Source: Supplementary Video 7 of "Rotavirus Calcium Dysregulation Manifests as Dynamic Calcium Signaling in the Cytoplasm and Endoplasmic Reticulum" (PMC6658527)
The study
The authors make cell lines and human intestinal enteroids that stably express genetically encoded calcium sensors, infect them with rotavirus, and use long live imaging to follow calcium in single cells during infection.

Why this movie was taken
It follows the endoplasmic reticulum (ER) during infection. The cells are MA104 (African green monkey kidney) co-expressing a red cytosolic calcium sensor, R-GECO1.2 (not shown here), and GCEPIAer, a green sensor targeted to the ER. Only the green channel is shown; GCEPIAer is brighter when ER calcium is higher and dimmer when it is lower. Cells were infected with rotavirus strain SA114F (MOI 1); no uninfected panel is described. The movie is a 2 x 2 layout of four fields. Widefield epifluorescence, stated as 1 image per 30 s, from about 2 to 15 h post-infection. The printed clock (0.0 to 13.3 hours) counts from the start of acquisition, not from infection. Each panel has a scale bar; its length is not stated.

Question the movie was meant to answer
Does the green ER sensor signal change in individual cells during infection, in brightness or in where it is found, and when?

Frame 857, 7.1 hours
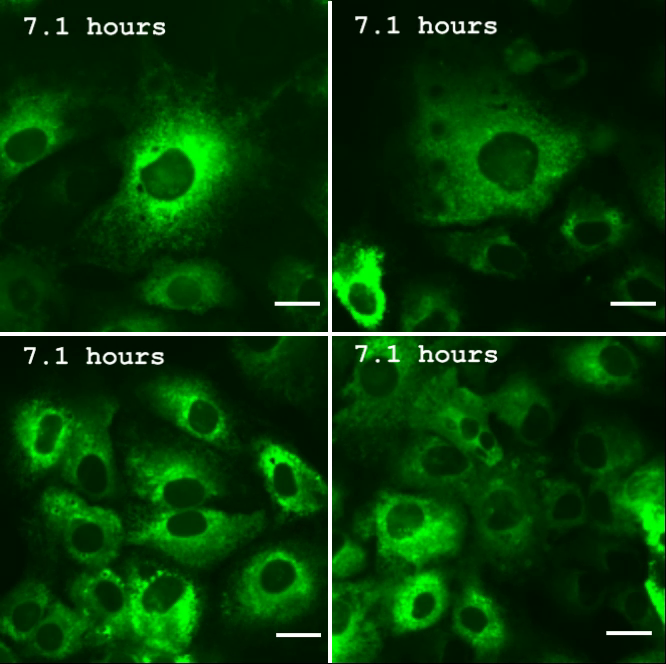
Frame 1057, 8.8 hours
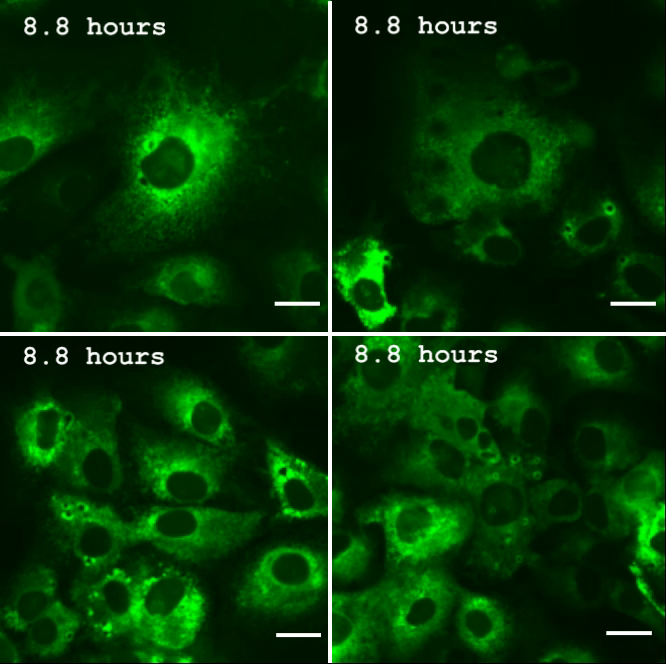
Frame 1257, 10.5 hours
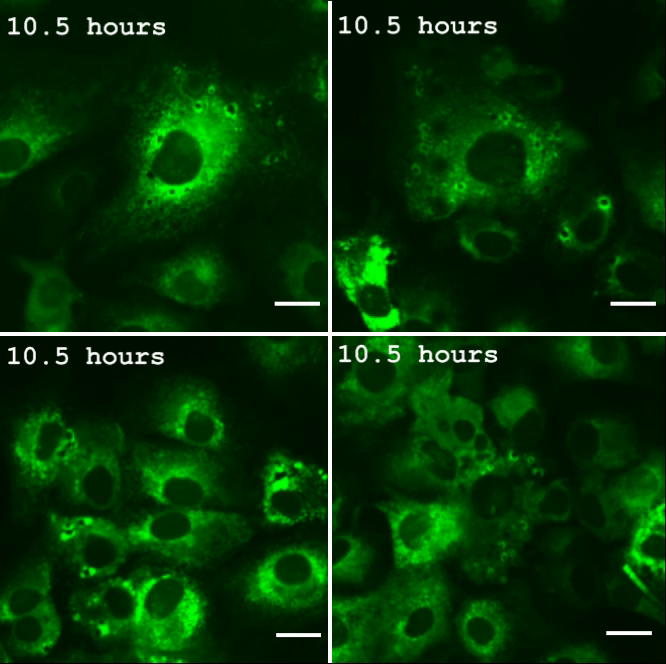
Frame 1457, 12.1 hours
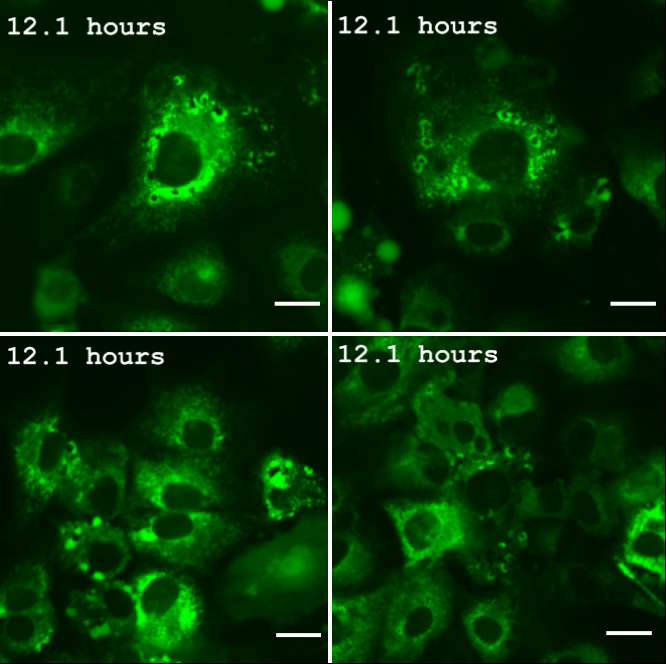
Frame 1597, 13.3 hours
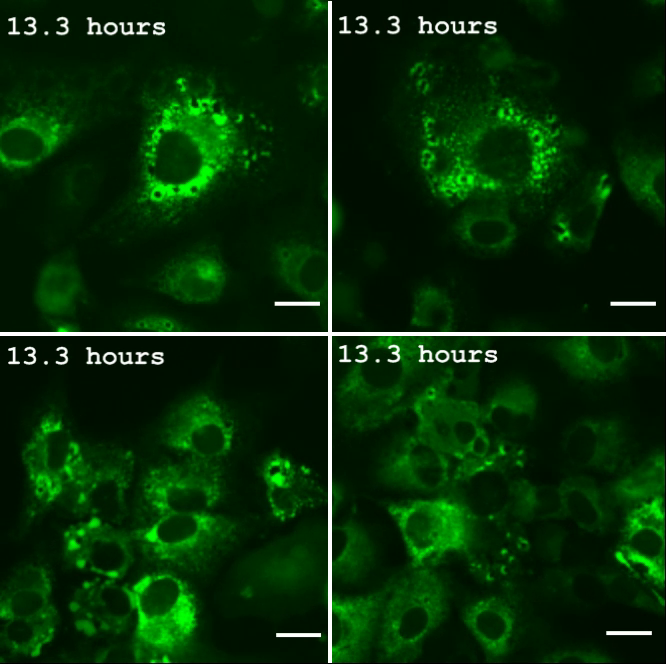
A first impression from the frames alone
Mostly smooth-ER cells collapse suddenly while ring-filled cells survive. Seen: the cluster cell that turns diffuse by 11.8 h had mostly smooth perinuclear ER and only a few small rings; the central cell, smooth until about 12.7 h, then dims, turns granular and blurs at its nuclear edge. The large cells full of rings, and the beaded edge cell that released calcium at 3.5 h, remain intact at 13.3 h. This is the opposite of a simple 'more remodelling, nearer death' order. Inference: heavy ER remodelling may mark a tolerated, productive state, while sudden death follows another route such as calcium overload, bystander signalling or phototoxicity. Very few cells.

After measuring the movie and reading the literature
Bursting cells are not mainly smooth-ER cells
Three rotavirus-infected cells clearly burst in this movie, but only one had mostly smooth ER, one was already granular and one could not be scored, while at least four smooth-ER cells survived, so the claimed link between smooth ER and sudden death does not hold.

The claim needs ring load scored against rupture in many cells, a mock panel at this light dose, and membrane and viroplasm markers. None exists here, and the ruptures that can be counted do not favour it: 1 of 3 is a mostly smooth cell, 1 of 3 was already granular, 1 of 3 cannot be scored. At least four smooth cells survive.

Rotavirus empties the ER of calcium and later wraps its replication sites in ER-derived membrane, seen as green rings. One part of the first reading is right. The large bottom-left cell, mostly smooth with a few small rings, loses 23% of its ER signal, breaks into bright vesicles and goes diffuse by f1408. Ring-filled cells of the upper fields and the beaded edge cell are still there at the end.

The second 'collapse' is not one. The central cell's signal falls 30%, recovers, falls again and is rising at the last frame, like the ER troughs in Figure 7A-B. Two ruptures were overlooked: the saturated top-right cell (f1411-1414) and a dim cell at the lower right of that field (f1333-1336), granular for over an hour before.

What the three ruptures share is the ending. In 3 of 3 the ER signal falls and fine texture then exceeds anything that cell showed since f900, before collapsing; in the saturated cell the margin is small. Calcium-driven ER fission, known in neurons (PMC2668765), would fit, but cause and mechanism are untested, and the central cell had similar falls without rupturing by the end.

When the bottom-left cell went, two neighbours dipped 19% and 11% and recovered. This did not generalise: one region dipped 6% after the bright top-right rupture and none tested after the dim one. It resembles rotavirus calcium waves (PMC10790754), and the neighbours were not killed.

Measurements also failed to help either side: whole-box granularity and ring counts were equal in the ruptured cell and the TL ring cell. Three ruptures is a minimum, since not every detector hit was viewed. Other movies cannot test the link.

Lysis itself is expected. The source says it was seen in its time-lapse imaging, mode unknown; infected MA104 cells die about 12 h after infection (PMC11854656) and necroptosis is described (PMC8754216). Verdict: one rupture confirmed, the generalisation not supported.

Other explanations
1) Ring-rich state tolerated, smooth state dies suddenly (first reader). For: 1 of 3 ruptures; two large ring-rich survivors. Against: 1 of 3 ruptures granular; at least 4 smooth survivors. About 5% as a real rule.
2) More remodelling, nearer death. For: 1 of 3 ruptures (dim TR). Against: ring-rich TL and TR cells alive at 13.3 h. About 10%, undecidable here.
3) Phototoxicity as main cause. For: 30 s imaging, no mock; one rupture is the brightest cell. Against: most cells survive and one rupture is the dimmest-type cell. About 15%, not exclusive of the best explanation.
4) Common trigger for the BL and bright TR ruptures, about 3 min apart (f1408 and f1411-1414). For: timing. Against: drops in TR began at f1375; third rupture about 10 min x 6 earlier, near f1333; the ring cells and bottom-right cell do not dip together. The wall-clock order of the four fields is not stated. About 10%.
5) Rupture sends a killing signal to neighbours. Against: dips clear in 1 of 3 ruptures and those neighbours recover. Under 5%.
6) Focus or out-of-plane movement. Against: vesicles, blebs and filled nucleus while neighbours stay sharp. Under 3%.

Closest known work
Nearest opened: PMC6658527 (source, passages): same cells; lysis and ring formation reported separately. Left as new: only an uncontrolled three-cell description of the ER in the minutes before rupture.
PMC11854656 (passages opened): infected MA104 cells ruffle and die about 12 hpi, release coincides with death. No ER sensor or ring scoring.
PMC8754216 (passages opened): necroptosis and apoptosis in infected MA104, viability falls 12-20 hpi. Population assays.
PMC10790754 (passages opened): rotavirus intercellular calcium waves. Like the neighbour dip; passages read do not tie waves to rupture.
PMC2668765 (passages opened): ionomycin or glutamate causes rapid ER fission before overt damage, reversible, reported independent of ER calcium level. Neurons, no virus.
Not opened (abstracts only): PMC7891116, PMC11740935. A search for ER fragmentation before rupture in infected cells gave no match among the listed openings.

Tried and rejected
Whole-box granularity as ring load: equal (0.109) in the ruptured BL cell and the TL ring cell at f1350, so it neither supports nor refutes the first reader there. Ring-template count: 3 in the ruptured BL cell and 3 in TL at f1390, 9 in TR; misses many TL and beaded-cell rings. Texture-collapse detector: found the known ruptures and the dim TR one, but also hit movement in other tiles, and not all hits were viewed, so three is a minimum. Video 6 loss detector: 0 hits, unvalidated. Neighbour dip as a general feature of rupture: came out against, clear in 1 of 3.

